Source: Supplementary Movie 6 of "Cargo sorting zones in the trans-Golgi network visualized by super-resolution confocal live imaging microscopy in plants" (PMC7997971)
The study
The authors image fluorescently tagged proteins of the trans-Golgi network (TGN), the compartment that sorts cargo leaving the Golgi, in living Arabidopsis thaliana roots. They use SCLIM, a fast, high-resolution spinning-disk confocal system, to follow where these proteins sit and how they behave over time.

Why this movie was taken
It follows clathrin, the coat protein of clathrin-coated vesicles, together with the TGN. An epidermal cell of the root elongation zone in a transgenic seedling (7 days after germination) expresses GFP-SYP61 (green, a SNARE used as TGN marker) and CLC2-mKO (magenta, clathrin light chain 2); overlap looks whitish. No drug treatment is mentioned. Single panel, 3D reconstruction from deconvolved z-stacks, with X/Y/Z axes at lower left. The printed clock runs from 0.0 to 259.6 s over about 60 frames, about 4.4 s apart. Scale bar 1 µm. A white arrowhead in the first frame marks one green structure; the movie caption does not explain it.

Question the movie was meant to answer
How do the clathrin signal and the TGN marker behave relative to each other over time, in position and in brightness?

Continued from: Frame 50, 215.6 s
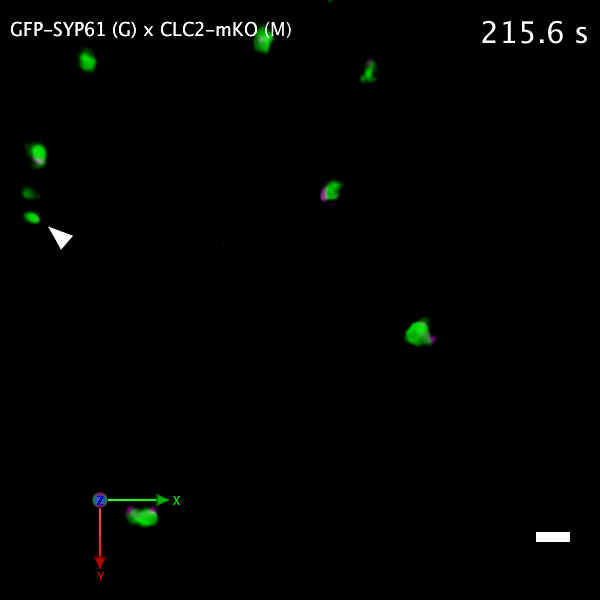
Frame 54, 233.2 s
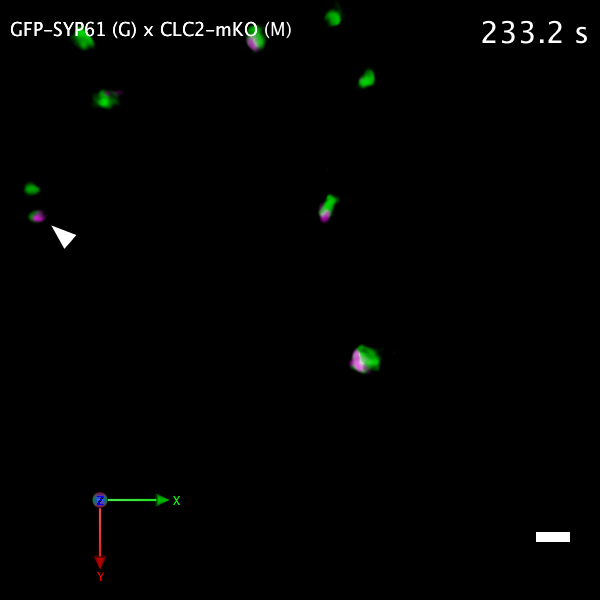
The arrowed TGN recruits clathrin rapidly in another round. Its lower SYP61 body is dim and without clear clathrin at 220.0 s, overlaps strong CLC2 by 224.4 s, and is CLC2-dominated with SYP61 along one side by 233.2 s, when it has lost about two-thirds of its 224.4 s SYP61 signal. Overlap followed by segregation fits a coat assembling on SYP61 membrane before the markers sort apart. The partner, about 0.8 µm away, stays bare, so recruitment is local. A thin SYP61 strand joins the two at 224.4 s, is fainter at 228.8 s and is gone by 233.2 s, which suggests two parts of one TGN completing their separation, although a passing contact would look similar.

The large isolated TGN, the one arrowed at the start, carries only small, shifting edge patches until an overlapping zone at 228.8 s becomes a broad cap by 233.2 s. The cap is far larger than the earlier spot, favouring recruitment, though this TGN also moves and probably turns. The TGN above it gathers its side patch into a polar cap as it narrows, and the top TGN builds a distinct patch.

The left TGN's clathrin patch vanishes as the body apparently moves about 1.7 µm. The assembly near the axes is gone by 220.0 s, probably out of the volume.

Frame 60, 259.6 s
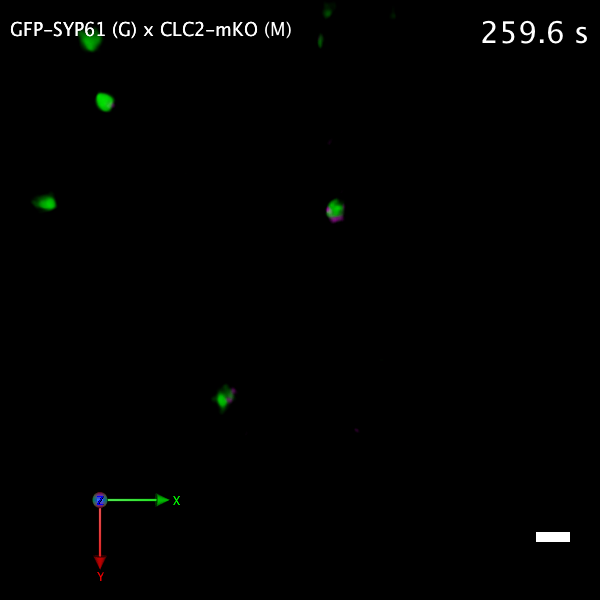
The arrowed TGN's newly coated body becomes a SYP61-poor clathrin carrier that travels, then disappears. It hardly moves and dims by 237.6 s, lies about 3 µm away at 242.0 s with only a trace of SYP61, and at 246.4 s is a CLC2 dot without detectable SYP61. It is gone by 250.8 s. That jump (about 0.7 µm/s) fits myosin transport, and the final loss fits uncoating, dispersal or exit in depth. Its SYP61 partner persists without clathrin.

The TGN to the right shows overlap, segregation and loss on one body: its cap becomes a CLC2 lobe by 242.0 s, which fades to a thin strand by 250.8 s. New edge patches appear at 259.6 s, probably renewed recruitment. The large TGN's cap shrinks, apparently turns to the opposite side, and vanishes by 246.4 s during a 6 µm run. This ends a fourth clathrin-bearing phase on the TGN arrowed at the start, if the fast-moving body is still that one. Its SYP61 signal falls too, to less than a fifth of the 233.2 s level by 250.8 s before partly recovering; partial exit from the imaged volume could explain both losses. Only small clathrin patches return.

Overall, clathrin comes and goes asynchronously while SYP61 membrane usually outlasts it.

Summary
The TGN in this root cell consists of separate, mobile SYP61-bearing bodies that repeatedly gain and lose clathrin domains. Coats first appear as edge patches overlapping SYP61, probably recruited from the cytosol by adaptors. They grow into caps within one frame to about 30 s, resolve into SYP61-poor lobes, then dim or detach. The TGN arrowed at 0.0 s can be followed through the film and has four clathrin-bearing phases. Clathrin-rich pieces leave it by 13.2 s and around 92.4 s, a bud is lost by 180.4 s, and a last cap disappears by 246.4 s. Between these it is almost bare for about 20–45 s. The TGN near the axes does this twice (lost by 22.0 and 127.6 s). The lower-left TGN built a large coat by 30.8 s and lost it by 61.6 s, as did the central TGN. Another piece left a second TGN at 171.6–180.4 s. The left TGN lost its coat by 193.6 s, regained clathrin at 206.8 s, and apparently gave rise to a SYP61-poor carrier that moved off at 242.0 s and vanished by 250.8 s. TGNs cycled out of step, and SYP61 membrane usually remained, although several whole bodies left view.

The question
Largely answered, within limits. In position, clathrin occupies restricted domains of the TGN: it overlaps SYP61 early, separates from it and then disappears, while the SYP61 body usually persists. Segregation is clearest at 39.6–61.6 s, 79.2–96.8 s, 110.0–127.6 s and 167.2–180.4 s, and renewed recruitment at 52.8–79.2 s and 140.8–162.8 s on the first arrowed TGN. In brightness, CLC2 rises and falls strongly on individual TGNs. SYP61 fades within the clathrin domain, and in most cases the remaining body also loses about a third to two-thirds of its SYP61 signal as a large domain segregates or leaves: the first arrowed TGN twice, and the central, axes, lower-left and left TGNs. It then recovers over roughly 40–50 s, about threefold on the first arrowed TGN, before lasting clathrin returns. The small bud lost by 180.4 s cost little SYP61. Mean SYP61 brightness per unit area of the TGNs changes little over the film, so bleaching does not explain these swings. Limits are the 4.4 s interval, turning and depth (these are signals in a rendered projection), and uncertain identities where bodies moved fast. Loss by uncoating, dispersal or exit in depth cannot be told apart.

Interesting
First, a single TGN releases clathrin-bearing membrane repeatedly, roughly every 65–90 s on the first arrowed one, and refills with SYP61 in between. Recovery of TGN markers after release has been described in other work (PMC9402974). Perhaps supply from the Golgi or endocytosis must rebuild the TGN before adaptors assemble a new zone. I am confident of the repetition, less so that SYP61 recovery sets the timing. Tracking with AP-1 and Golgi markers in three dimensions would test it.

Second, detached structures about 0.5 µm across, which lose SYP61 and can travel at roughly 0.7–0.85 µm/s before vanishing, are probably Golgi-independent TGNs. AP-1- and clathrin-labelled compartments are known to leave the Golgi-associated TGN with SYP61 while AP-4 stays (PMC9402974). The same study's other movies agree: with a Golgi marker, a SYP61- and CLC2-bearing piece leaves a Golgi-attached TGN and fades to a trace, and with AP-4, a clathrin body leaves an AP-4-bearing one. This movie has no Golgi marker, so the match is an inference. The secretory-zone SNARE VAMP721, correlative electron microscopy, and actin or microtubule inhibition would help show what the pieces carry and how they move.

Third, some edge patches nearly vanish within one interval (127.6–132.0 s, 136.4–140.8 s), whereas others grow into caps. Early coats may abort unless stabilised by adaptors or cargo. My confidence is low because turning could mimic this. Subsecond imaging in wild type and AP-1 mutants would test it.

